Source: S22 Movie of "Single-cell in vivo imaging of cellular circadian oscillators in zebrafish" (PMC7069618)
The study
The authors made a transgenic zebrafish, Tg(nr1d1:VNP), in which the promoter of the clock gene nr1d1 drives a destabilised, nucleus-targeted Venus fluorescent protein. They image live larvae to follow clock gene expression in single cells during development, under different lighting.

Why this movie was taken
It shows the pineal gland of one larva (DD fish 4 of four) raised in constant darkness from soon after fertilisation, for comparison with larvae kept in 12 h light/12 h dark. Green is the nr1d1:VNP reporter. Two-photon imaging, dorsal view; the larva was anaesthetised and embedded for each session and released in between. Seven panels, left to right: 3.5, 4.0, 4.5, 5.0, 5.5, 6.0 and 6.5 days postfertilisation (every 12 h). Each panel is an image stack, so successive frames most likely step through depth, not time. Stacks were computationally aligned for cell tracing; tilted black edges probably come from this. Depth step and scale are not given.

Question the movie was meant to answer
In a larva raised in constant darkness, how does reporter signal in pineal cells compare between time points 12 h apart over these days?

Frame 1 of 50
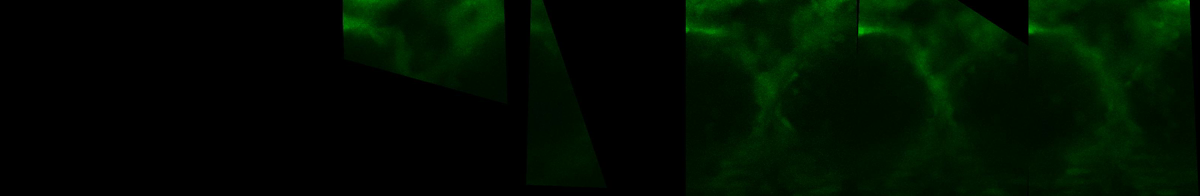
The pineal gland is a small light-sensitive organ at the dorsal midline of the forebrain. Its photoreceptor cells contain their own circadian clocks and produce melatonin at night. In each clock, Clock and Bmal proteins activate genes including *nr1d1*, Per and Cry feed back to inhibit them, and Nr1d1 protein represses *bmal1*. Because the Venus reporter is destabilised and sent to the nucleus, nuclear brightness should follow recent *nr1d1* promoter activity, with a lag for protein synthesis and decay.

In other work on zebrafish, light starts or synchronises these clocks. This larva had almost no light cue, so its cells might fail to cycle, cycle out of step, or share a rhythm. Samples 12 h apart could reveal a shared daily swing as alternating bright and dim sessions, but would miss one sampled near its midpoints.

At this depth no pineal nuclei can be recognised. At 5.5, 6.0 and 6.5 days, diffuse bands border dark, rounded regions, probably tissue outside the gland's cell cluster with autofluorescence or out-of-focus light. The similar layout suggests the same anatomy was found each time. The 4.5- and 5.0-day stacks are only partly present, and 3.5 and 4.0 days are blank; alignment probably explains this, so it says nothing about expression.

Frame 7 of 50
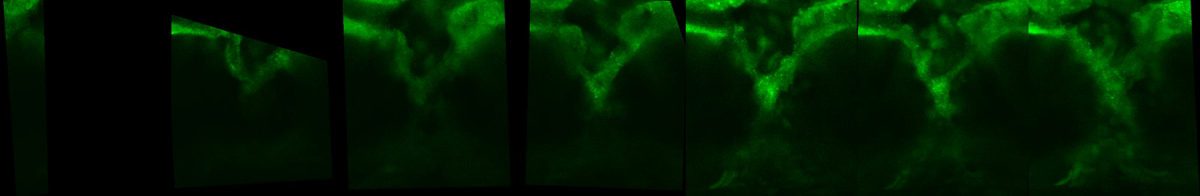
The focus has probably moved deeper toward the pineal, at the midline where two brain lobes (likely the optic tecta) meet, but no clear nuclear clock signal can be read yet. The tissue between the lobes sharpens from haze into a granular V- or Y-shaped band at 5.0, 5.5 and 6.0 days, and a similar V now appears at 4.0 and 4.5 days, so the same anatomy recurs across sessions. The grainy, continuous texture suggests autofluorescent meninges, skin or pigment cells, although a few nuclei could be hidden in it.

Within the V, faint rounded bodies emerge, clearest at 5.5 days. They could be the first reporter-containing nuclei, but are too dim and poorly resolved to tell. The lobes stay dark, consistent with little detectable *nr1d1* promoter activity there at this depth. The band is brighter at 5.5 and 6.0 days than at 4.5, but no nuclei are resolved in it, so this is not evidence of a rhythm. It does warn that the later sessions may be brighter overall.

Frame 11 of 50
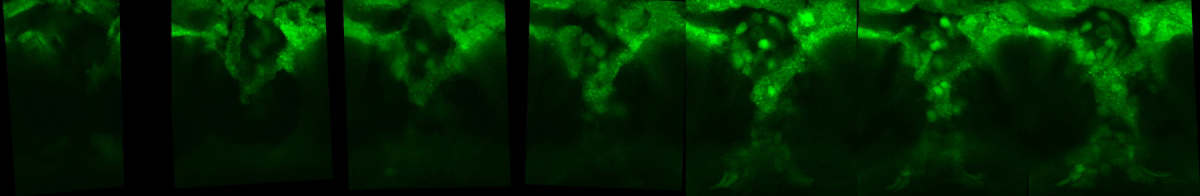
Reporter-positive nuclei now stand out at the midline, so the *nr1d1* promoter has recently been active in these cells despite rearing in darkness. At this deeper level, the faint bodies noted earlier resolve into smooth, compact ovals, best seen at 5.5, 6.0 and 6.5 days, within a dark, rounded pocket that is probably the upper pineal. Similar bodies are weaker at 5.0 days, and dim and blurred at 4.0 and 4.5. A few bright ovals also appear in the stem of the V at 5.5 and 6.0 days, so reporter cells extend into the tissue between the lobes.

Neighbouring nuclei differ in brightness within one session. Their clocks may be at different phases, but cell type, maturity or depth could equally explain this. Nuclear signal at 5.5, 6.0 and 6.5 days shows no obvious bright-dim alternation here, as might be expected if darkness weakens the shared rhythm while expression rises with development. Only the uppermost cells are in view, so this is tentative.

At 3.5 days, no nuclei are recognisable yet.

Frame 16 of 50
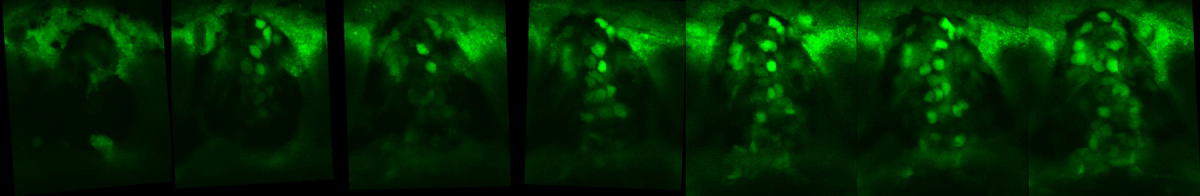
Many pineal cells have recently transcribed *nr1d1* without a light-dark cycle: from 4.0 days on, reporter-positive nuclei line the midline as the focus deepens and the granular V gives way to a column of ovals. These are probably mostly photoreceptors, though the rearmost could be another midline cell type. A similar pair of bright midline nuclei recurs at 4.0, 4.5 and 5.0 days, perhaps the same cells.

Bright nuclei number only a few at 4.0 and 4.5 days, more at 5.0, and many from 5.5 onward, suggesting that development recruits expressing cells or raises their output even in darkness. Part of the gain at 5.5 days may be session-wide, because tissue outside the gland brightens too.

The cells do not change together at 4.5 days. The nuclei nearest the anterior tip are about a third dimmer at this level than at 4.0 days, while the midline pair is over a third brighter. One dim session for the whole gland cannot produce both, so different cells follow different courses. At 3.5 days a similar dark pocket is outlined but holds no distinct nuclei, so expression may not have begun or may lie deeper.

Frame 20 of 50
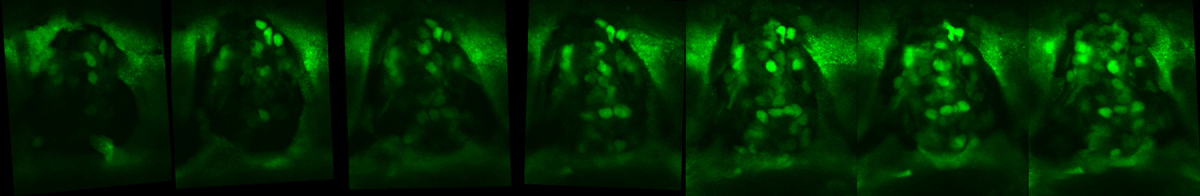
Pineal cells already transcribe *nr1d1* by 3.5 days in darkness: a few dim nuclei emerge in that session's pocket as focus deepens. This settles the earlier doubt in favour of depth, so expression had begun, though more weakly than later.

The cells also seem to keep their places as the gland matures. A tight group at the anterior tip recurs from 4.0 to 6.0 days, and a transverse row lies further back from 4.5 days on, so likely the same cells can be compared. The row is faint at 4.5 days, with perhaps one member at 4.0, then strong from 5.0 onward, whereas the tip cells are already bright at 4.0. Cells therefore probably raise promoter output on different schedules, perhaps by type or birth date.

The row's rise looks more like maturation than a shared daily swing. The tip cells dip by roughly a fifth at 4.5 days, recover by 5.0, and at 6.5 days only nuclei about half as bright occupy their place, although midline cells nearby stay bright and tissue beside the gland is not dimmer. Promoter output in the tip cells has probably fallen by then, or the cells have moved or been lost. A weak rhythm in some cells remains possible.

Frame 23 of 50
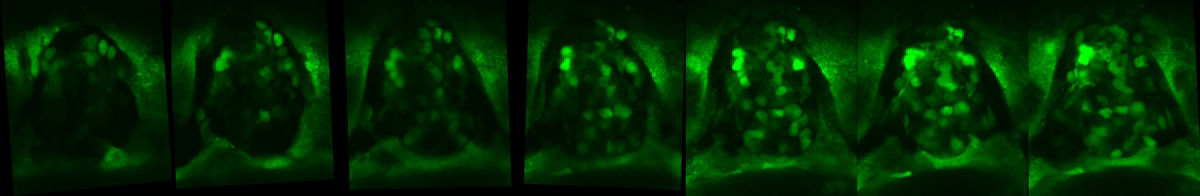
Pineal cells along the gland's flanks are transcribing *nr1d1* too, so activity in darkness is not confined to the midline. As focus deepens, a compact lateral cluster sharpens near the narrow end from 4.0 days on, while the tip cells and transverse row fade from 5.0 days onward as they leave focus. The opposite flank has fewer bright nuclei, perhaps because the gland is tilted or the two sides differ.

At 3.5 days a few nuclei line the narrow end and its flanks, but the broad interior stays nearly empty; by 5.0 days it holds many. The tissue around the gland still shines at 3.5 days, so poor signal alone is unlikely to explain that gap, which fits progressive maturation.

The lateral cluster is also about a tenth dimmer at 4.5 than at 4.0 days, and clearly dimmer than at 5.0. The tissue beside the gland is equally bright at 4.0 and 4.5 days, so a dimmer session does not explain it. A small real drop in these early-bright cells, perhaps a weak rhythm, is possible. One dip does not make an alternation.

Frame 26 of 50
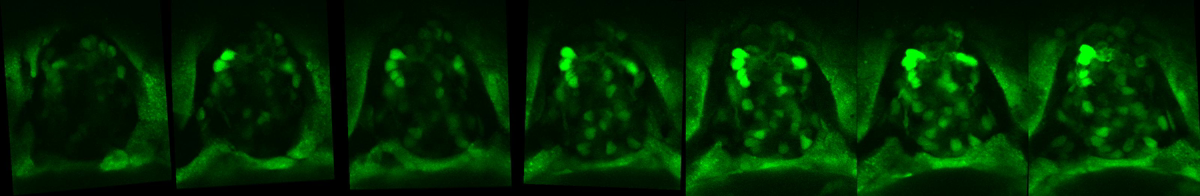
A small set of flank cells reports far stronger *nr1d1* promoter output than the rest of the pineal in darkness. As focus deepens, the lateral cluster sharpens into two to four very bright nuclei from 4.0 days on, while the tip cells and transverse row fade out of focus. A partner on the opposite flank is moderate at 4.0 and 4.5 days and strong from 5.0 to 6.0, so the two sides are less unequal than at shallower levels. It is weak at 6.5 days even though the lateral cluster there is sharp and saturated at the same level, so a session-wide depth shift is unlikely. Lower output is the simpler reading, unless that cell moved or died.

Thin strands arch between the flanks, clearest from 5.0 to 6.0 days. They may be processes of these cells, filled by Venus escaping the nucleus, which would hint at neurons or another distinct cell type.

The cluster's dip at 4.5 days persists at this depth, at about a fifth, but its near-saturated signal later could hide modest swings. At 3.5 days its place holds less than half the 4.0-day signal at this level, supporting later maturation.

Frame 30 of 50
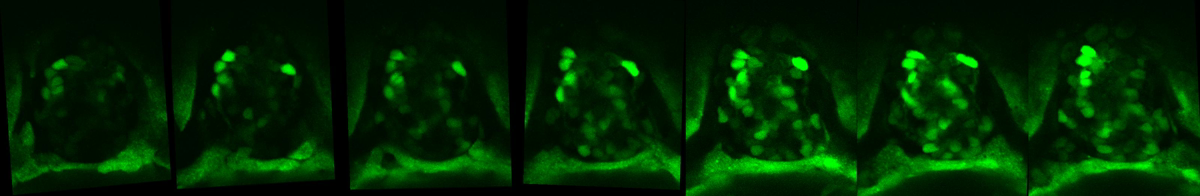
The brightest pineal flank cells were already transcribing *nr1d1* by 3.5 days in darkness. A short chain of moderately bright nuclei now sharpens in that session where the lateral cluster sits later, so the faint signal there at shallower levels was partly depth. Output still looks lower than at 4.0 days, which fits a rise with age.

The partner on the opposite flank is now strong at 4.0, 4.5 and 5.0 days, so its moderate signal was also a focus effect. It remains hard to find at 6.5 days.

Many interior cells seem to lag behind. They are sparse and dim at 3.5 days, few at 4.0, more numerous but dim at 4.5, and abundant from 5.0 onward. The gain between 4.5 and 5.0 days is the firmest, because tissue outside the gland keeps the same brightness. The further gain at 5.5 days coincides with a roughly 1.5-fold brightening of that tissue, so promoter output is only part of the explanation, at most.

The lateral cluster is again dimmer at 4.5 days than at 4.0, while the interior gains visible nuclei. A session-wide loss of brightness therefore cannot explain the dip, and a weak rhythm limited to flank cells remains possible, but one dip is thin evidence.

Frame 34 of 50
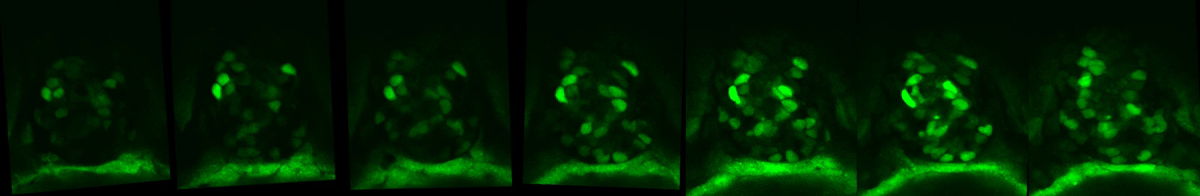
Deeper in the pineal, strongly *nr1d1*-expressing cells ring a darker core in the older sessions. The flank cluster and its partner near the narrow end fade out of focus while a pair of flank nuclei further back stays bright. Facing them, two or three interior nuclei separate sharply from 5.0 to 6.0 days, and oval nuclei line the broad rear edge. Zebrafish pineal photoreceptors are known to surround a lumen, so the core is probably that space or cell processes around it.

At 3.5 days several dim interior nuclei come into focus. These cells were expressing early, but weakly, and output rises by 5.0 days.

The flank nucleus furthest back is about a fifth dimmer at 4.5 than at 4.0 or 5.0 days. At 6.5 days its place holds a nucleus no more than half as bright as at 6.0, and only a moderate nucleus lies near the missing partner's place. That nucleus sits further back and may be a dimmer neighbour. Other cells keep their level and position between these sessions, so some flank cells have probably lowered their output, unless they moved or were lost. The 5.5-day session is bright, which argues against a steady alternation, but its near-saturation and generally brighter tissue could hide a trough.

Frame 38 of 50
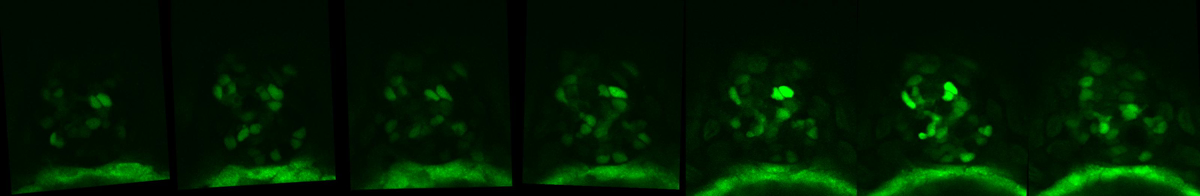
The deep pineal interior holds a pair of neighbouring cells that already transcribe *nr1d1* clearly by 3.5 days in darkness. As focus deepens, the flank cluster and rear-edge nuclei fade, while this touching pair sharpens across the core from the flank cluster, at matching places from 3.5 to 6.0 days. At 3.5 days it is about as bright as at 4.0, so the interior cells do not lag as a group; some start early.

The pair's output then looks similar at 4.5 days, about 1.7 times higher at 5.0, and near saturation at 5.5 and 6.0. It shows no 4.5-day dip, unlike the tip and flank cells, which weakens the case for one rhythm shared by all cells, though saturation may hide later swings.

At 6.5 days the pair's place holds only a faint signal, about a quarter or less of the 6.0-day level, while the nucleus just behind it is still bright at the same depth. A depth offset is therefore unlikely. The reporter is unstable, so a real fall in promoter output within 12 h is plausible, but loss or movement of the cells cannot be excluded.

Faint strands run back from the pair at 5.0 and 6.0 days, perhaps processes containing some cytoplasmic Venus.

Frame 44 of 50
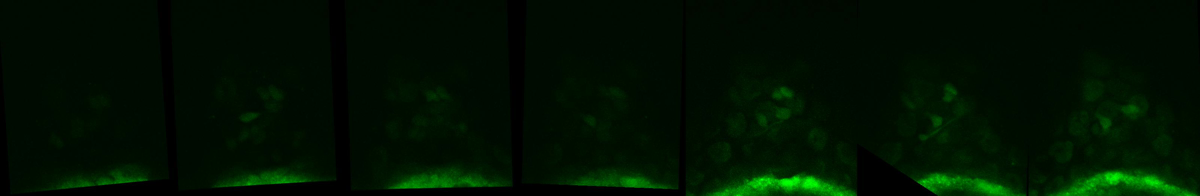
The strongly *nr1d1*-expressing pineal population is thinning out at what is probably the gland's deep side. As focus descends, nuclei fade in every session, fastest at 3.5 and 5.0 days. The tissue behind the gland also dims, so this is depth and light loss rather than falling promoter output.

The deep pair remains longest from 4.0 to 6.0 days. Out of saturation, it is still brighter at 5.5 and 6.0 than at 4.0 or 4.5 days. It is now faint at 5.0, but there it simply drops away faster with depth; in the planes where it was sharpest, it clearly outshone its 4.5-day self. A wedge-shaped nucleus behind the core recurs at 6.0 and 6.5 days, equally bright in both, and nuclei occupy the same place from 4.0 days. It is probably one cell still expressing, and it shows that this level is matched between the last two sessions.

At 6.0 days one thin, straight process sharpens from a small bulb-like body across the deep gland, with a fainter strand at the same place at 5.5 days. This strengthens the case for Venus-filled processes, perhaps a neuron's axon, though a glial or vessel cell is possible. Larger, dim rounded bodies around the gland at 5.5 to 6.5 days may be weakly expressing neighbours or autofluorescence.

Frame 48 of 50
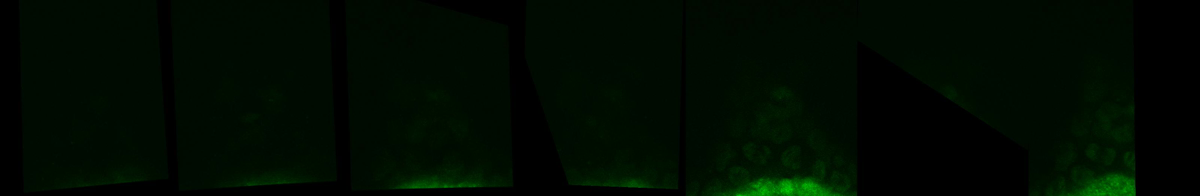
The focus is leaving the deep side of the pineal, so these last planes say little about *nr1d1* output. The deep pair fades to a smudge at 5.5 days and to almost nothing from 3.5 to 5.0. At 6.0 days it blurs before the aligned stack's edge reaches it, so none of this loss reports promoter shutdown. The thin process disappears within a few planes, so it runs nearly flat beneath the gland; its parent cell remains unidentified.

Between the gland and the bright tissue behind it, larger rounded cells sharpen at 5.5 and 6.5 days, many with a brighter rim and darker centre. That pattern fits cytoplasmic signal around a dark nucleus better than nuclear Venus, so I now lean toward autofluorescence over weak expression. They are probably non-pineal, perhaps choroid plexus epithelium, which lies nearby in larval zebrafish. Similar bodies are faintly present at 4.5 and 5.0 days, where the deep signal is dimmer, so they are probably a standing tissue and add no evidence about maturation or rhythm.

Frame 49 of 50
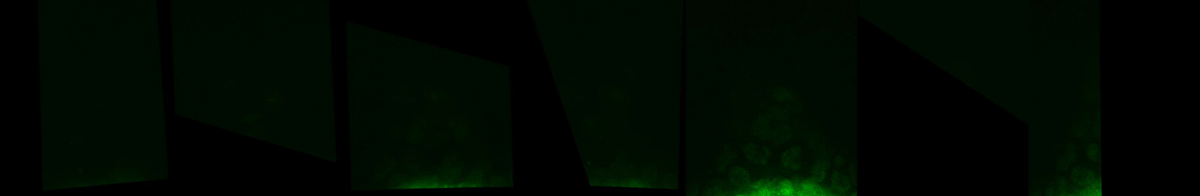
The focus is now at or just below the pineal's deep limit, in the rounded cells behind and beneath it, so this plane adds nothing about the pineal clocks. At 5.5 days these cells form a loose mosaic with dark gaps, several still with dim centres, and the last smudge of the deep pair blends into it. Similar large, rounded bodies are faintly present at 4.5 and 5.0 days, and perhaps 4.0, as expected of a standing tissue, such as choroid plexus, seen through differing amounts of light loss. Cropping leaves 6.0 and 6.5 days too incomplete to compare.

Across the stack, pineal cells in darkness express *nr1d1* by 3.5 days, and many reach higher output by 5.0 to 5.5. The later course differs between cells. Early-bright tip and flank cells dip modestly at 4.5 days, the deep pair does not, and at 6.5 days the tip, one flank and the deep pair fall while the upper flank cluster stays saturated. That favours maturation with weak or unsynchronised rhythms, although single-cell rhythms cannot be established from seven time points.

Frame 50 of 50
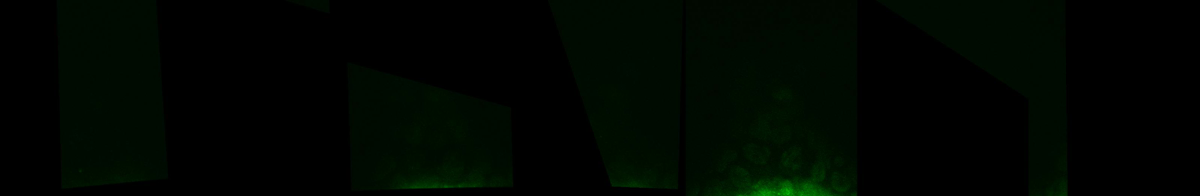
No change in pineal clock state can be read from this last plane: the focus is beneath the gland, in the neighbouring tissue. At 5.5 days the large rounded cells still form a mosaic with dark gaps, and similar bodies remain faintly visible at 4.5 days. Their persistence fits a standing tissue, perhaps choroid plexus. The dim bodies at 4.0 days are lost only because the aligned stack ends there.

The movie therefore closes on the picture already built: pineal cells raised in darkness express *nr1d1* by 3.5 days, and many reach higher output by 5.0 to 5.5 days without a gland-wide 12 h alternation. By eye, weak rhythms and out-of-step rhythms look alike. The authors' single-cell tracing across such larvae found oscillations strongly dampened rather than desynchronised, while the developmental rise persisted. In a *per3* luciferase line, too, expression rose with development regardless of light, but rhythms in constant conditions needed earlier light-dark exposure (PMC546037). Probably, then, maturation raises promoter output without light, whereas a strong daily swing needs light-dark exposure.

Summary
Pineal photoreceptors contain their own clocks. Clock and Bmal proteins activate *nr1d1*, Per and Cry feed back to inhibit them, and Nr1d1 represses *bmal1*. Because the nuclear Venus is unstable, its brightness roughly follows recent *nr1d1* promoter activity. The movie steps down through one dark-raised larva seen at seven ages, so nuclei that appear and vanish between frames are entering and leaving focus. At 3.5 days some cells already express the reporter, mainly on the flanks near the narrow end and in a deep interior pair, with dimmer interior cells. By 4.0 days the tip and flank cells are bright. Interior and rear-edge nuclei become more numerous by 5.0 days, and expression is strong and widespread at 5.5 and 6.0 days. At 6.5 days it remains widespread, but the tip cells, part of the flanks and the deep pair are much weaker. Most bright cells otherwise keep their relative places. The simplest reading is that maturation raises promoter output without light cycles, and any daily swing is weak or confined to some cells.

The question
The movie answers this partly. Signal rises from 3.5 to 5.0 days, is highest at 5.5 and 6.0, and falls in a subset of cells at 6.5. Frame 16 shows the midline column growing with age; frame 30 shows the rise across the gland. The gain from 4.5 to 5.0 days is the firmest, because tissue outside the gland does not brighten. From 5.0 to 5.5 that tissue brightens about 1.5-fold, and it also brightens in another dark-raised larva (DD fish 3), so part of that gain may be session-wide.

There is no gland-wide bright-dim alternation. At 4.5 days the early-bright tip and flank cells dip by about 15 to 25%, while upper midline nuclei brighten and the deep pair holds level. At 6.5 days the tip, the rear flank cell, the opposite-flank partner and the deep pair drop to between a quarter and a half of their 6.0-day signal, while the upper flank cluster stays saturated. Most nuclei lie within a few planes of the same depth in each session and the tissue outside is not dimmer, so depth or session brightness does not easily explain these changes. A trough at 4.5 and 6.5 days in some cells is possible, but 5.5 days is near saturation and cannot confirm it. In a light-dark larva (LD fish 1) the brightest nuclei also dip at 4.5 days by a similar amount; those of DD fish 3 do not. Sampling every 12 h cannot separate a flat signal from one caught near its midpoints. The published tracing found dampened rather than desynchronised oscillations, which this movie fits but cannot prove.

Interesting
First, a few flank cells near the narrow end far outshine their neighbours (frame 30). The study's double-labelled larva shows reporter nuclei lying among *aanat2*-positive photoreceptors, so a distinct photoreceptor type is most likely. Projection neurons or, on one side, parapineal cells remain possible. Their brightness is clear, but their identity is a guess. Crossing the reporter to markers for each type would test it.

Second, cells follow different courses. The tip cells and deep pair are strong early and weak at 6.5 days, the transverse row comes later, and the upper flank cluster stays high (frames 20 and 38). Birth date, cell type or clock phase could set this; loss or movement of cells could explain part of the late fall. I am fairly confident of the differences and unsure of the cause. Birthdating, a constant nuclear marker and hourly imaging around 6.0 to 7.0 days would test it.

Third, a thin, straight process runs beneath the gland at 6.0 days, with a fainter strand at the same place at 5.5 (frame 44). It could be a Venus-filled axon, but might be glial or vascular. Confidence is low. Sparse membrane labelling with neuronal, glial and vessel markers would decide.

